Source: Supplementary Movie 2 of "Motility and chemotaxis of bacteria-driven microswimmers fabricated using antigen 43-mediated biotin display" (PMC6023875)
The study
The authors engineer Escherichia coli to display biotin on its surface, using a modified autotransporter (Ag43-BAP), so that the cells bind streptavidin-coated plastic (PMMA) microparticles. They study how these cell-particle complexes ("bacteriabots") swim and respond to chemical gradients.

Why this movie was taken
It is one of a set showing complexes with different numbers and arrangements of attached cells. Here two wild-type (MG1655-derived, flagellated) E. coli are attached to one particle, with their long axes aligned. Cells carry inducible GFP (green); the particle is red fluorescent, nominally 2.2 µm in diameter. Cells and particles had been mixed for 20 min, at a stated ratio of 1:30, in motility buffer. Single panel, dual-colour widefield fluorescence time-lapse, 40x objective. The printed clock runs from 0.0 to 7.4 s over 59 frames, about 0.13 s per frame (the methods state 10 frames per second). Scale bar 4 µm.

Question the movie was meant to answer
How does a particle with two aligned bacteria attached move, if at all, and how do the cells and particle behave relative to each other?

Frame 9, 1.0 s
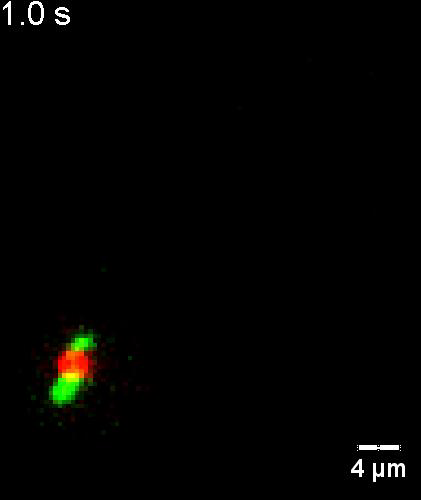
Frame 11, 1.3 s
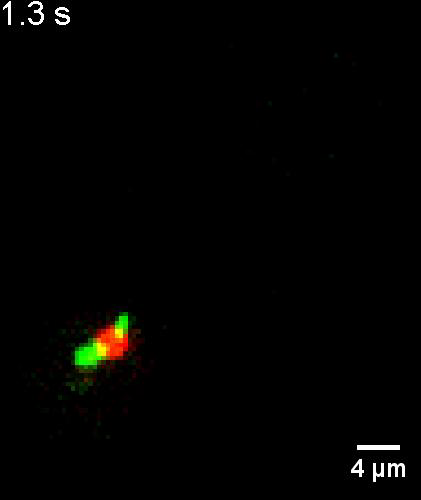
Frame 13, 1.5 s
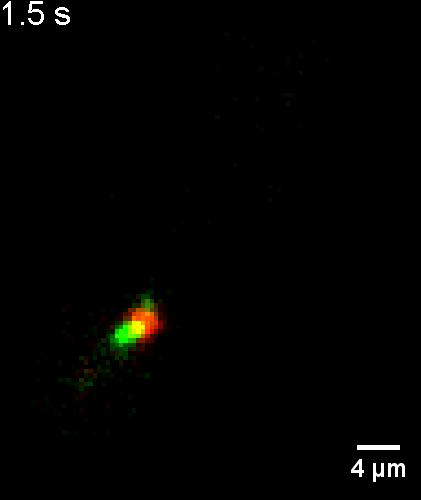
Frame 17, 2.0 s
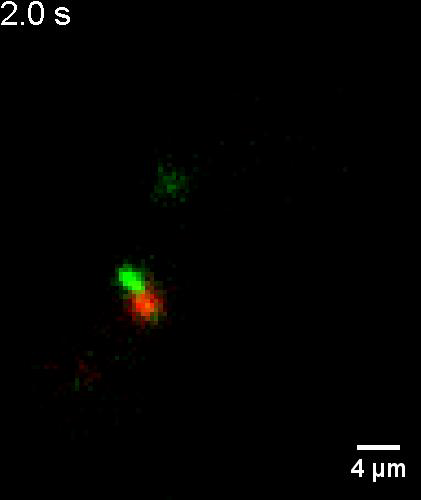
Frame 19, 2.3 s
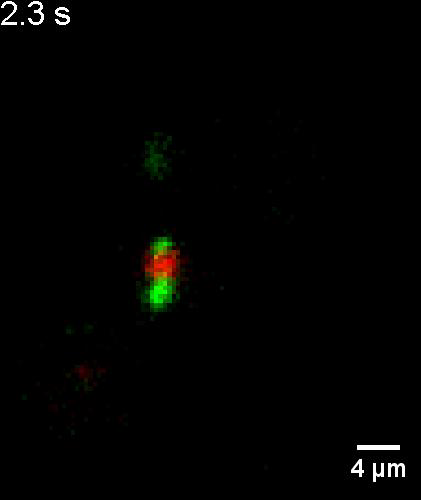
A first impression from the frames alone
Large turns alternate in sense and mostly cancel, so the complex keeps returning to a similar heading. Seen: after about 1.0 s the longer cell swings one way by about 90° (1.7-2.0 s), back by about 145° (2.0-2.3 s), then one way (3.0-3.2 s), back (3.6-3.8 s), and again the first way by about 110° (3.8-4.1 s). Despite these swings, it returns each time to the same rear-facing sector, and both main runs go in roughly the same direction across the field. Known: tumbles in free E. coli change direction partly at random and would not be expected to undo one another. Inference: some apparent tumbles may be the wide phase of one slow precession, with a bent two-cell body swinging on a cone around a persistent heading and seen in projection. Alternatives are chance, a restoring torque from a nearby wall, or an external bias such as a gradient. This goes beyond the notes, which treat each turn as a separate event.

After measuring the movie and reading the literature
Bead with two bacteria swings but keeps heading
A bead carrying two bacteria swings widely from side to side and then sets off in roughly its old direction, but in one complex with only two or three runs this cannot be told from ordinary tumbling and chance.

This rests on one complex, and the decisive tests (3D tracking, many complexes, smooth-swimming mutants) cannot be run on this movie.

Two E. coli sit at nearly opposite sides of one bead. The first reader saw the longer cell swing widely one way and then the other while the complex kept travelling up and to the right.

The swings are real: -134, +147, -84, +87 and -94 degrees between frames 9 and 33. The cell lies within 60 degrees of the rear direction in 23 of those 25 frames, and the two main runs head at 34 and 57 degrees. Fig. 2D panel II already plots that path.

The wider claim does not hold. Over the whole movie the cell leaves the rear sector in 16 of 59 frames, and a third, slower run heads at -17 degrees. Alternation is no evidence, because swings cut at reversals must alternate; randomising step signs gives as many swings and similar cancellation (P=0.34). The angle wanders less than a random walk would (P=0.03), but P=0.07 once run wobble is allowed for. Run headings this similar arise by chance 12-33% of the time. Whole-movie boundedness remains at P=0.02, though through end-on frames.

My preferred reading, run-and-tumble, is likely but not proved. In the first stall the complex slows from 13.6 to 6.8 um/s and backs up, while axis spread rises from 16 to 52 degrees. A fixed cone under steady thrust should not do that. But large steps are not significantly concentrated in slow phases: 13 of 15, when 42 of all 58 steps are slow (P=0.14). The foreshortening test against a cone is weakened by defocus, so precession is disfavoured, not excluded. A small fast flip in the apparent bend fits rotation of a bent body, undersampled at 8 Hz.

Tumbles of free E. coli only partly randomise direction, with means of 62-69 degrees, so some return to heading is expected. The nearest published work tracked almost the same swimmers in 3D and saw helices broken by tumble-like reorientations. What is left as new is only the body-axis record of one complex. None of three other movies measured showed the effect, and none has this geometry. The source paper does not analyse turn sense in the parts read.

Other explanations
(a) One slow precession on a cone, the wide swings being its projection: about 15%. For: the bead dims at f15-16 (peak 188-198, against 249-250 at f9-12) and the short cell drops out of the profile at f15-18, so the body tilts in depth; big steps are not significantly confined to slow phases. Against: swing amplitude jumps between run and stall, and the complex backs up. A fixed cone spanning -244 to -96 deg has a half-angle near 74 deg and should be strongly foreshortened at mid-swing, yet the tip is at 3.32 um at f18 against about 3.7 at the extremes and 2.1-2.4 end-on. Defocus and saturation inflate that distance, so this is suggestive only; no 3D fit was possible.
A small FAST wobble is separate: within runs the apparent bend flips nearly every frame (2, -2, 31, -11, 44, -5 deg in f9-14; 7 of 10 reversals in f19-30). It fits rotation of a bent body, probably aliased at 8 Hz; no chance level was computed, and random noise would also reverse about two times in three.
(b) A restoring bias, e.g. one dominant cell re-forming its bundle at the same pole: about 15%. For: the long cell trails at about 170-180 deg to velocity in most frames of both runs; whole-movie boundedness. Against: it fixes polarity in the body, not heading in the field; the body flips about 200 deg at f37-41 and a third run heads -17 deg.
(c) Wall torque or gradient: about 10%. No gradient is described for this preparation; height above the glass is unknown.

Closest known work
Nearest: PMC5604384 (opened at passages). 2.2 um PMMA beads with one to three E. coli by biotin-streptavidin, 87 trajectories in 3D; helical or near-helical paths broken by tumble-like reorientations. Same: almost the same swimmer, steady rotation plus tumble-like breaks. Different: bead paths, not cell axis, in the parts read. Left as new: only the body-axis record of one opposed two-cell complex; no established cancelling rule.
PMC3329434 (opened at passages): tumbles as rotational diffusion, mean 69 deg, so partial return to heading is expected. Free cells.
PMC8291660 (opened at passages): mean tumble angle 62-68 deg, skewed small. Free cells.
PMC10004597 (opening text in search only): flagellum-driven beads and attachment geometry; a lead, not read.

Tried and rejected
Measurements against a cancelling rule: lag-1 correlation +0.07 in f9-33, -0.01 whole movie; cancellation P=0.34 in f9-33; third run at -17 deg; heading concentration P 0.12-0.33.
Measurements against my tumble reading: big steps not significantly concentrated in slow phases (P 0.14-0.42 over six threshold choices); step size against speed weak (Spearman -0.29, P=0.03 whole movie; -0.23, P=0.28 in f9-33); whole-movie boundedness P=0.02 and cancellation P=0.025.
Dropped: treating f25-30 as a run.
Weak controls: Movies 1, 4 and 6; the dipole angle is noisy in Movie 1 and a two-cell average in Movie 4.
Six literature searches found no report of cancelling turns.

